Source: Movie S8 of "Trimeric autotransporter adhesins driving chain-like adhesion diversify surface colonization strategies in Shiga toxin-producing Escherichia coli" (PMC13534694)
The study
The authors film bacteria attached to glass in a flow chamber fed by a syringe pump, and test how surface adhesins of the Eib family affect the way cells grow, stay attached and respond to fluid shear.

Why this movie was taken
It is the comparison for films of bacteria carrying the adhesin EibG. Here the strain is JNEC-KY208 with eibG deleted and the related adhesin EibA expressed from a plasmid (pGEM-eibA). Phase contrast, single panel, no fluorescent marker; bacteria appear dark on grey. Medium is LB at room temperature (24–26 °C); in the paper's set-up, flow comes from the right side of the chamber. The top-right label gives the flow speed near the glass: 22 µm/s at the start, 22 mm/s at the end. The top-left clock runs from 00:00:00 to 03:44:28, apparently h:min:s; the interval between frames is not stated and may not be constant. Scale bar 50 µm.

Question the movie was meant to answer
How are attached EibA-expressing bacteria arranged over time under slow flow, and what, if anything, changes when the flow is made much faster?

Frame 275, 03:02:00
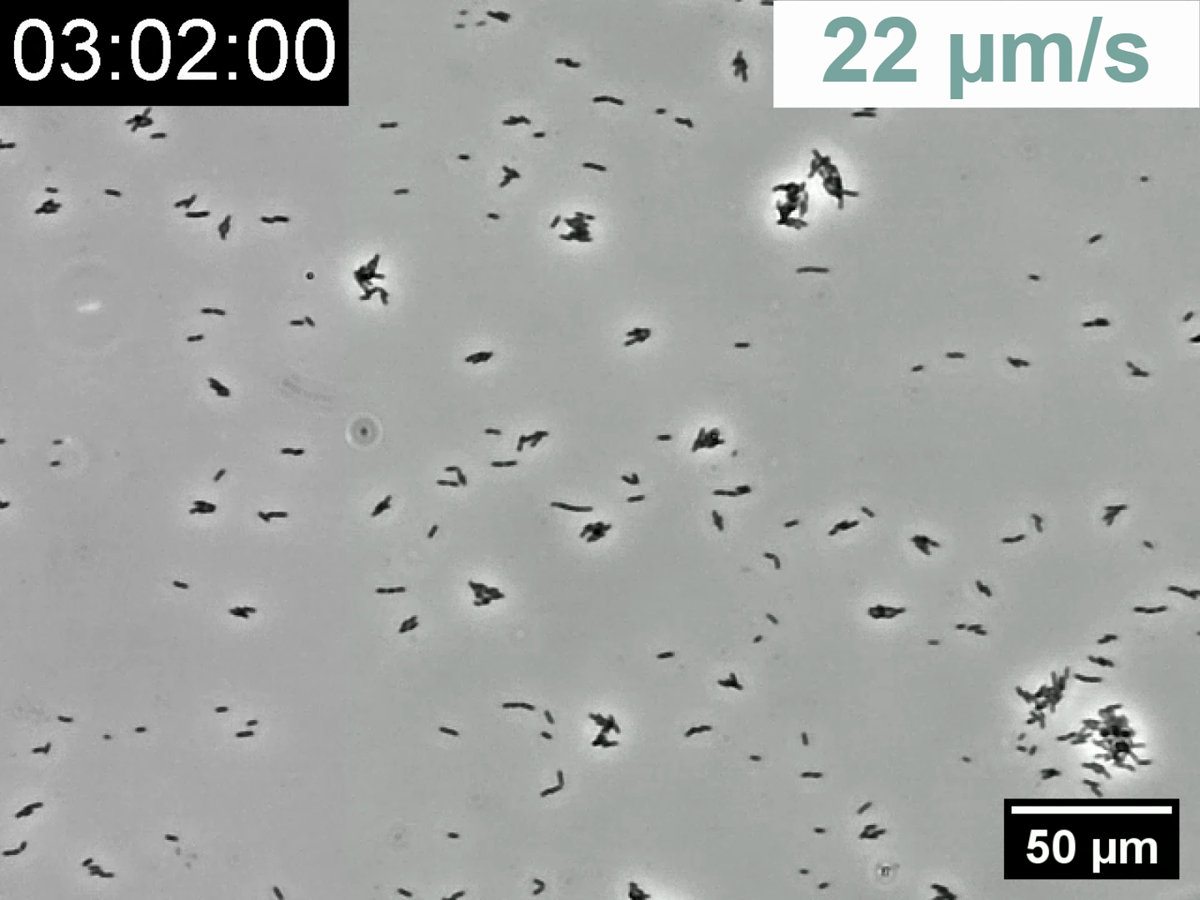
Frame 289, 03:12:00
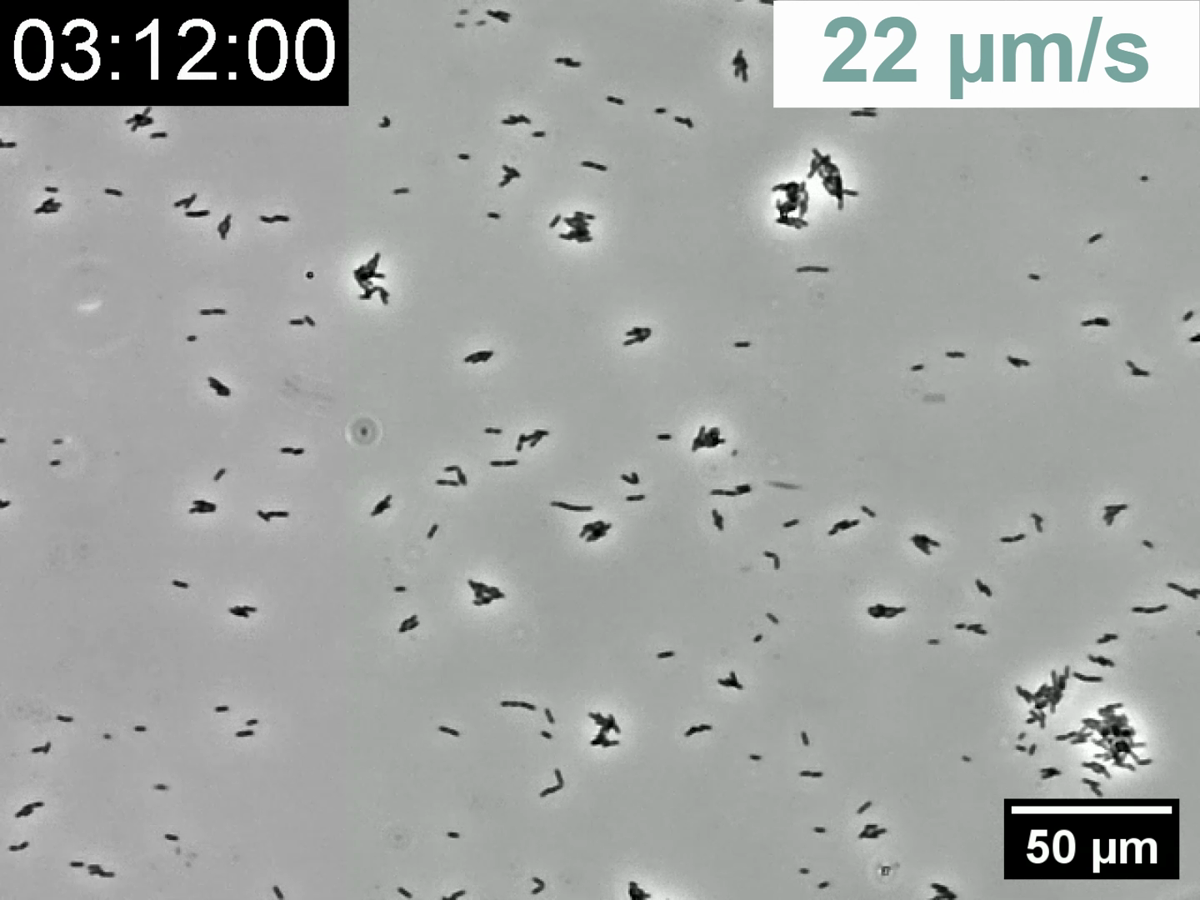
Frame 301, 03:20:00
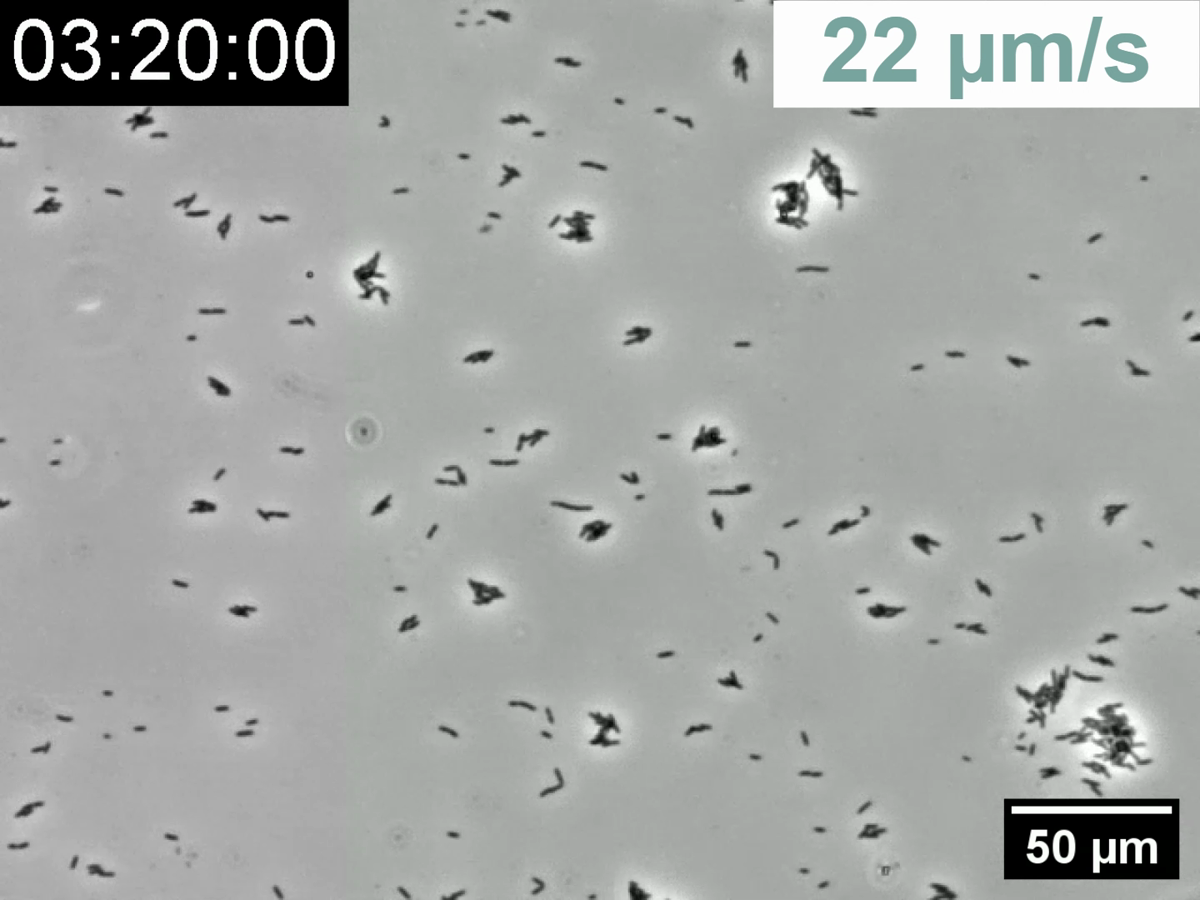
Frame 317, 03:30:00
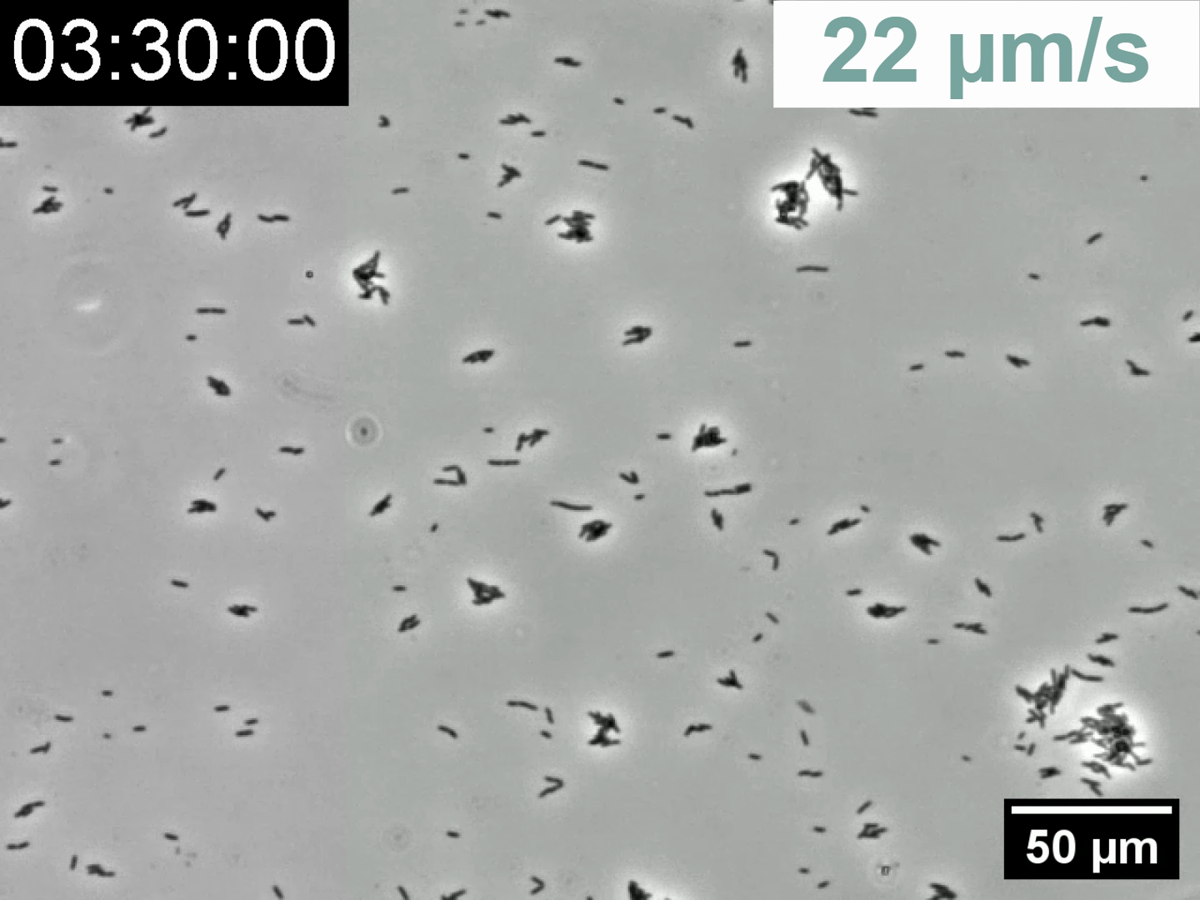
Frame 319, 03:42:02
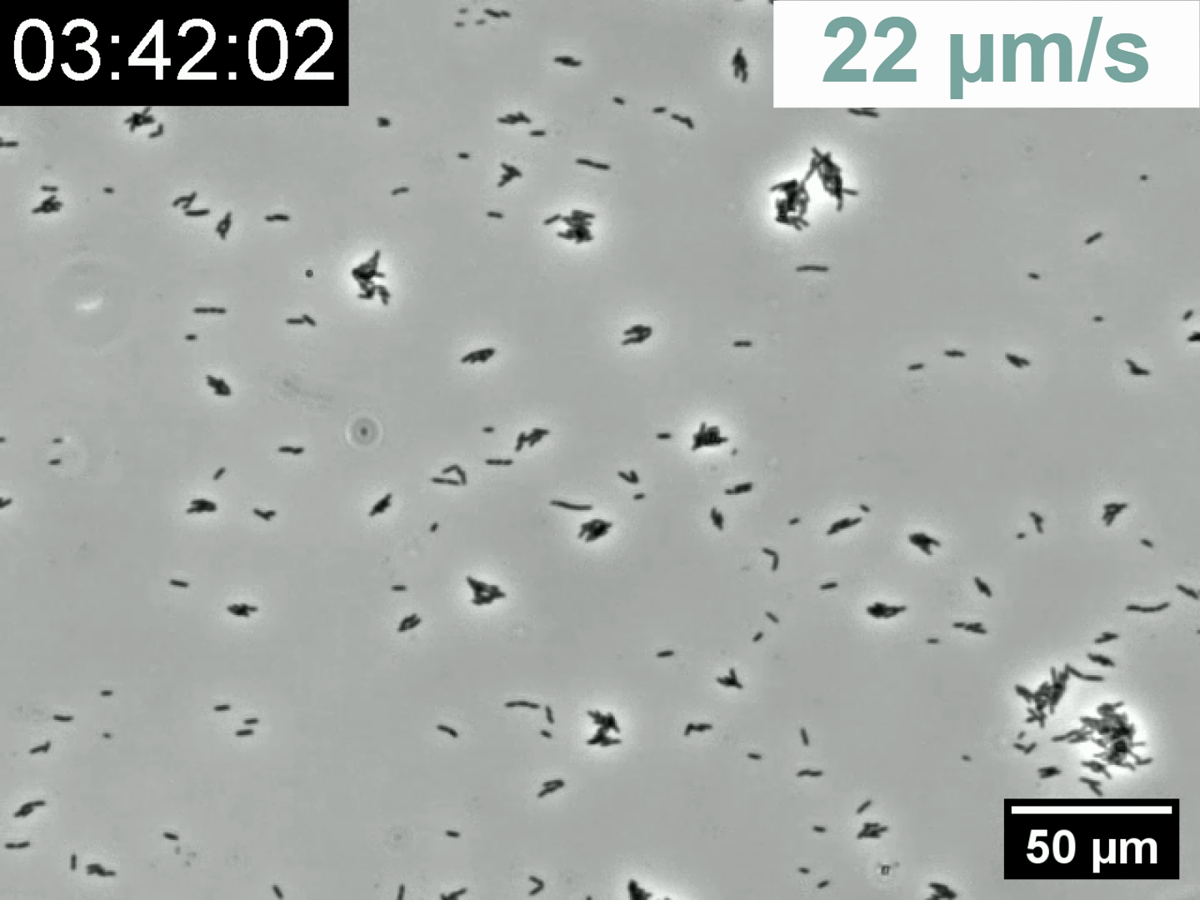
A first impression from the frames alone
Cells that leave a group are arrested about 3-5 µm downstream, a similar distance at 22 µm/s and 22 mm/s. Seen: single cells part from their neighbours, stop a few micrometres downstream and then hold, before and after the thousandfold speed increase. The frame 593 and final close-ups show two clear cases under fast flow. Established: a free cell at 22 mm/s crosses such a gap in well under a millisecond, and an adhesin stalk is far too short to span it. Inference: if arrest were rebinding at a fixed rate after free drift, the distance should grow with speed. A similar distance points to a geometric limit, such as a long tether (pilus, flagellum, extracellular strand), a flip about one pole, or rolling without ever losing the glass. Cells carried farther would simply be lost, so the sample is selected and small.

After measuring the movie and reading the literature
Cells at clump edges move one cell length
In one movie of clumped bacteria, 25 of 31 new cell positions seen after the flow was made much faster adjoined a position lost at the same moment, as if cells moved about one body length at most, but whether they swing over, slide or are tethered was not resolved.

What decides between a flip, a slide and a tether could not be tested: sampled frames are about 1 s apart under fast flow, and there is no flow reversal or label. What follows is geometry from one movie.

When a bacterium leaves a clump and stops a few micrometres downstream, it might have drifted free and been caught, or never let go. The stops are real: at 5 of 5 named sites a cell parts from its neighbours and then holds.

After the flow was raised, 31 persistent new patches appeared. In 25 of 31 a patch lost at the same moment lay within 1 µm, against 2.3% for losses from other times. Those 25 steps were all downstream, 2.1-5.0 µm, median 0.90 of patch length and at most 1.12. Some are rearrangements inside clumps rather than departures. The control rules out chance pairing, not a slide. Turning is resolved only in a few cells: a slow-flow cell that turns about one end and then the other, two part-turns under fast flow, and an upright cell that lies down around the switch.

Several results go against a neat flip. Six of 31 do not adjoin; one of these adjoined by another measure. Fitted ends differ by 0.4-1.5 µm, and step length follows cell length only weakly (r about 0.4, n = 9, values of). Patches lost outnumber gained, 64 to 31, so far-travelling cells vanish and the ceiling may be partly selection. I put a swing about a held end at 55%, a long tether at 20%, a slide or clump relaxation at 20%, and re-landing at 5%.

The similar distance at two speeds is not established. Slow-flow pairing was 10/14 early, 2/7 around the switch, and unusable between because of a contrast jump. Slow flow also shows arrivals 8.7 and about 14 µm away and isolated landings.

The source describes clumps flattening as a whole without partial release; I read its legend and text, not the figure image. The movie shows cells parting from groups, and dark area falls by about 18%, much of it from small objects. The nearest paper opened, PMC3683016, reports pilus-borne moves up to about 4.5 µm. What is left as new is a small single-cell measurement. No second EibA movie exists, and the EibG chains are not a clean control.

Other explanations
(1) Long tether such as a type 1 pilus: moves up to about 4.5 µm are published (PMC3683016). For: same distances. Against: part-turns. No label or recoil test. About 20%. (2) Sliding, rolling or clump relaxation by up to a cell length: fits 25/31 as well as a flip does, and several of the 31 are changes inside clumps. Against: turning in the few resolved cases. About 20%. (3) Free flight and re-landing: for: isolated slow arrivals; 64 losses against 31 gains leave many cells untraced. Against: no isolated re-landing away from a group found under fast flow. About 5% at fast flow; possible for slow frames 217 and 259. (4) Artefact: drift at most 0.6 px per sampled frame, neighbours still; contrast jumps do corrupt frames 291 and 301. (5) Selection: far-travelling cells leave the sample, and pairing favours short moves. This could create the apparent ceiling and is not excluded.

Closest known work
PMC3683016 (opened, keyword passages): E. coli on type 1 pili shift up to about 4.5 µm with flow, by pilus uncoiling. Same size of move and geometric limit; differs in mechanism, single cells not clumps. PMC13534694 (source, opened): same movie, whole-clump flattening. Left as new: only the paired single-cell step measurement (25/31) and a few part-turns in one EibA movie. PMC5491521, PMC12802323, PMC6787227: search openings only, not opened; background on multiple tethers, flow-bent flagella and twitching models. Four searches returned no report of this for EibA; that is a limited search. Shear turning a rod held at one end is expected mechanics.

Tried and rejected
Even frames are not decoded, so no finer timing. First detector mixed in growth and refocusing; replaced by paired gain/loss with a time-shuffled control, which tests chance pairing only. X-shaped site first cropped wrongly, corrected in a check. Late slow-flow totals discarded because of the jump at 301; the remaining slow counts (10/14 early, 2/7 around the switch) do not give a matched comparison. Step against length correlation weak (values of). EibG movies not a clean control.

